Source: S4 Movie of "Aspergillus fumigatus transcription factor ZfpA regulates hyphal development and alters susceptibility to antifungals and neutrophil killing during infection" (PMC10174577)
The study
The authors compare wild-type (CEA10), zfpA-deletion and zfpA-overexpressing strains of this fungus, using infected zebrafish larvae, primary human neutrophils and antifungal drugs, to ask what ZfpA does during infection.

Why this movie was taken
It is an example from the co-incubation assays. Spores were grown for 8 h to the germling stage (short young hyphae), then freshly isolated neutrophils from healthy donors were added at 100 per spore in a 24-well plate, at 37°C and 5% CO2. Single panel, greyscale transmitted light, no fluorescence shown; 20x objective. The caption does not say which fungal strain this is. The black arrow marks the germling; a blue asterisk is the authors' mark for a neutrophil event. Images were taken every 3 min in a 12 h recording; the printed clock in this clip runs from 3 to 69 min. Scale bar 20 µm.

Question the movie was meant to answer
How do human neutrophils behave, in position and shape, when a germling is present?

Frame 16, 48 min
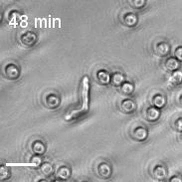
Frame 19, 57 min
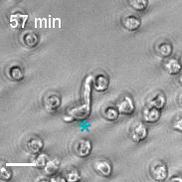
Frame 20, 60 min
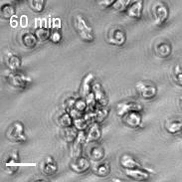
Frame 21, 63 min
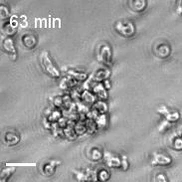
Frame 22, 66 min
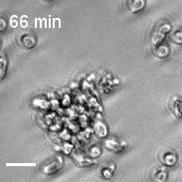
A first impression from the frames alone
Field-wide shape switch within one 3 min interval, before any convergence. Frames: at 54 min nearly all cells are smooth and round; at 57 min more than half are angular or ragged, several without leaving their places, and only one cell is flattened on the germling. Known: LTB4 can relay a swarm signal between neutrophils. Inference: if the signal started at this germling it covered at least about 50 µm within 3 min. An external cause fits equally well, such as a swarm at another germling outside the crop, a medium or temperature disturbance, or synchronous adhesion to the plastic. The background does not explain a quiescent period of nearly an hour followed by a switch.

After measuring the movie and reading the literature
First touch of fungus rouses nearby neutrophils
In one movie, in the same three minutes in which a single human neutrophil flattened onto a young Aspergillus filament, 13 of 19 other neutrophils scored went from mostly round to irregular before piling onto the fungus; the authors' own caption says this, and whether the touch caused it was not tested.

What is missing comes first. Whether the flattened neutrophil caused its neighbours to change shape cannot be tested here: frames are 3 min apart, the field is cropped, and there is no germling-free well, inhibitor or calcium reporter. What follows is one event in one movie.

The observation holds. Of 20 cells scored, 19 were round at 54 min. At 57 min 3 were round, 3 ambiguous and 14 irregular; leaving out the one flattened on the germling, 13 of 19 others are irregular, 23-69 µm from it. A template measure agrees: 9-14 round-cell matches in frames 4-18, 5 in frame 19, then 2-3. Brightness and sharpness are steady across the step. Eight of the 13 have a match within 2.8 µm in the previous frame, so shape probably changed before position.

Several results limit this. Six of 19 cells had not clearly changed, so it is most of the cells, not the whole field. The scoring was shuffled but not truly blind, and the two measures disagree on at least one cell. Distance from the flattened cell does not predict change (p=0.97), and the lower-right bias is a post hoc trend (p=0.065). A few irregular cells are present throughout the quiet period.

The likeliest reading, about 0.7, is ordinary swarm initiation. The convergence on this germling at 60 min favours it. Speed is no obstacle: a relay speed fitted to human neutrophil data is about 1.7 µm/s, and calcium waves from pioneers on Candida hyphae average 334 µm across. A signal from outside the crop (0.18) and a global disturbance (0.1) remain open. LTB4 is inferred from the literature.

The other co-incubation movies neither repeat nor refute it. In 0 of 3 could it be tested, because neutrophils are already at the germlings at 0 min. They do carry a caution: many round cells sit beside occupied germlings for hours, so an engaged germling does not by itself keep neighbours irregular. Automated counts there failed their controls.

The long quiet period has an ordinary account too: Fig 3C shows mostly immediate contacts with outliers past an hour. Cells beside the germling earlier drew no response, but contact in 2D cannot be verified.

The source paper states the finding in the S4 caption, including the order, contact then shape change then accumulation. Fig 3, Fig 4 and the parts of the reviewer response that I read do not quantify it. The nearest other paper opened is PMC12256248. Only this clip's counts are new, so it scores low.

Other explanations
1) Signal from outside the crop, such as another swarm: about 0.18. For: far lower/right cells changed while several left/upper ones did not (trend p=0.065, post hoc), and the flattened cell could itself be a responder rather than the source. Against: cells then converge on this germling. Missing test: uncropped recording. 
2) Global disturbance or synchronous adhesion to plastic: about 0.1. For: no germling-free well is shown. Against: 6 of 19 cells stayed round or ambiguous in the same field, image optics are steady, and convergence follows. 
3) Focus, splice or display artefact: about 0.02. Against: steady sharpness and brightness, cells kept in place.

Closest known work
PMC10174577 (source, passages read): reports it in the S4 caption. Nearest other paper opened: PMC12256248 (passages read): human neutrophils on Candida albicans hyphae; attachment to signal spread 1-13 min, mean stretch 22.7 µm, calcium wave mean diameter 334 µm, roughly symmetric. Same: a pioneer on a hyphal target, then activation of neighbours. Differs: Candida and calcium dye, not unlabelled shape on Aspergillus. PMC7781602 (passages read): relay model fitted to human swarming data, about 1.7 µm/s. PMC9576560 (passages read): LTB4 and swarming to fungi; no shape-switch passage found. PMC5261818 (passages read): human neutrophils swarm on A. fumigatus hyphae; no synchronous shape switch found in those passages. Search abstracts only: PMC8298094 (pioneer neutrophils in zebrafish swarms), PMC7372224 (calcium alarm signals and LTB4). Left as new: only the cell counts and distances for this one clip.

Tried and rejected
Focus/brightness/drift artefact: rejected. Outward gradient from the germling: not found, p=0.97. Directional sweep: trend only, p=0.065, post hoc. Automated round-cell counts in S1-S3: the template found almost no round cells and the radial-symmetry detector also marked irregular cells; both failed their positive control and are discarded. Replaced by looking at sampled frames, which cannot exclude a brief switch. Template counts in frames 1-3 discarded.

